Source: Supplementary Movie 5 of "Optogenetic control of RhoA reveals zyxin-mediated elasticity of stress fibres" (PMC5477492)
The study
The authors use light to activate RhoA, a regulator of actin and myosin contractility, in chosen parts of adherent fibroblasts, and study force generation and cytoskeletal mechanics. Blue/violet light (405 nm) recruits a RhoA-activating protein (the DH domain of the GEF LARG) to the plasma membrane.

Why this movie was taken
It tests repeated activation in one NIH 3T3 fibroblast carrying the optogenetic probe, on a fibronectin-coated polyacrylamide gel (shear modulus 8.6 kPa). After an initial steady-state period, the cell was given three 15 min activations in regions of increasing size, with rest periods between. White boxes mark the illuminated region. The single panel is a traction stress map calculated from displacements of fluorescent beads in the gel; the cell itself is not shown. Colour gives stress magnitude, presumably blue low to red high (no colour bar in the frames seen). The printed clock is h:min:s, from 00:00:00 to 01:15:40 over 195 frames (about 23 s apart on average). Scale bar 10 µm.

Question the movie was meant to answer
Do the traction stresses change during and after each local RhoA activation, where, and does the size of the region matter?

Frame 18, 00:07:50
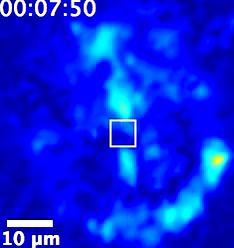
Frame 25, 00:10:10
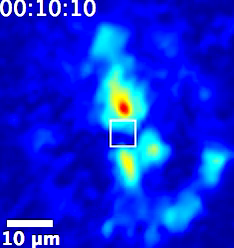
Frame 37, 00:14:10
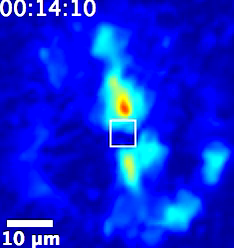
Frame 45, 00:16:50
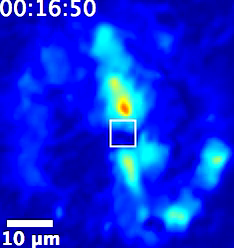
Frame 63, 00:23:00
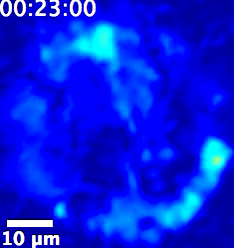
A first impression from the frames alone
The hottest site of the smallest activation goes nearly silent when a larger strip covers the same area. Seen: the three boxes are nearly nested, with centres within about 2 µm (my estimate), so the 32 µm strip contains most of the first box. In the first activation the strongest stress sits just above that box (10:10-20:30). In the second, stress there is moderate and shared with a neighbouring track. In the third, the same place is part of a low-stress arch above the strip's middle, while load sits at a track near one end, the flank site and the margin. The near-box track below also gives way to a more distal band. The notes partly explained differences by box position, but near nesting weakens that. Inference: in a uniform active sheet, traction should appear all along the strip's edge, so loss at the middle suggests fibres carrying load to a few anchors, cancelling pulls, or loss of the inner adhesions. A nucleus above the strip is another possibility.

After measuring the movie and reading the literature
A cell's strongest pulling spot fades in later rounds
In one fibroblast, the spot that pulled hardest when a small area was light-stimulated pulled less in the next two rounds, although each round lit a larger area nearly covering the first, while other places in the cell pulled harder.

In the one cell available, the hottest site of the smallest activation does weaken when larger regions are lit. It does not go silent, and the movie cannot tell whether region size or repetition is responsible.

The three boxes are nested, 5.7, 16 and 33 µm wide, with top edges within 1.1 µm. The spot just above the first box peaks at 0.90, 0.63 and 0.35 of the colour scale (about kPa), against 0.05-0.11 at rest. Following the box edge gives the same fall. Among 30 grid sites that were hot in the first round, 22 peak lower in the third, but only 16 fall at both steps. The loss is therefore real but patchy.

The load is not lost from the cell. The outer part of the same column holds steady, its summed stress does not fall, and its centre moves about 4 µm outward. Tracks to the left become strong. The left track stands about 7 µm inside the last strip's end, so hot places do not simply mark the strip ends.

A uniform sheet does not explain this. My elastic sheet predicts a rise at the site in 4 of 4 settings, and a Maxwell sheet carrying its own viscous history does so in 9 of 9. The authors' fit even assigns the first round the lowest active stress. Uneven anchors or fibres are the natural inference, in line with the reader, but no fibre, adhesion or stress vector was seen.

At the hottest site the decline starts under a constant box, 0.90 to 0.61, and later rounds peak near where the last ended (0.61 to 0.63, 0.38 to 0.35). That suggests wear at an inner anchorage. The test across sites went against a general rule: both joins match at 7 of 30 sites, and below the box there is no decay inside rounds two and three. The only other traction movie opened shows stress climbing throughout activation. I give wear about 40% and size-driven redistribution about 35%.

The paper prints the maps in Fig 2e but discusses only rises and total strain energy. It already reports fibre-directed contraction and adhesion rupture. Other papers opened report reproducible cycles, saturation under repeated pulses and adhesion sliding after a traction rise. What is left as new is one cell's site-level redistribution. Repeating the same box three times, then reversing the size order with labelled paxillin and actin, would decide it.

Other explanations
1. Size itself redistributes load to long fibres with peripheral anchors, slackening the inner site (about 35%). For: below the box the fall occurs between rounds; new hot sites appear with wider boxes. Against: A decays under constant boxes.
2. Cancelling pulls at A (about 10%). The map is magnitude only and Fig 2e arrows are too small there. Against: it gives no reason for decay under a constant box.
3. Altered dose or probe dilution (about 5%). Against: whole-map mean rises 0.14, 0.24, 0.29, and the authors' fit needs higher, not lower, active stress later (0.28, 1.57, 1.68 kPa).
4. Cell or box shift, or nucleus position (about 7%). Against: edge-locked ROI gives the same fall; rest maps register within 2 px (r=0.55 for the first pair, weak; 0.84 for the next two). Neither the cell nor the nucleus is visible.
5. Reconstruction artefact (about 3%). Against: grid 0.86 µm, saturated spots roughly 10 µm away, background autocorrelation similar (0.64-0.76), decline begins before any clipping.

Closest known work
Nearest: PMC5477492 (source, opened), same data; fibre-directed contraction, edge and peripheral rises, adhesion rupture on over-activation. Left as new: the site-level fall and outward shift in this cell.
PMC9989885 (opened, repeated-activation section and discussion): pulses of increasing duration, saturation of active stress, stable set point; it reports averaged strain energy and model stress there, not single sites.
PMC5309899 (opened, passages): states cycles were highly reproducible and no appreciable traction change in over 30 min of activation; goes against general fatigue.
PMC11217342 (opened, passages): local traction rise, then focal adhesion sliding and disassembly, triggered by microtubule targeting.
PMC10511242 (search abstract only): structural polarization guides force propagation in doublets.

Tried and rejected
Rejected as main cause: box mismatch, edge distance, ROI size; drift and changed smoothing; uniform elastic sheet; uniform Maxwell sheet with built-in history. These are my simplified 2D models, not the authors' fit.
Rejected as a general rule: carry-over between rounds (7/30 sites) and within-round decay (Movie 4). Control: of 77 sites first loaded in activation 2, activation 3 peaks were lower than the previous end at 24, within 0.07 at 34 and higher at 19, so matching ends are common even without the pattern at A. Site A was chosen because it was hottest first, which favours a fall; an unselected window maximum also falls (0.96, 0.67, 0.53).

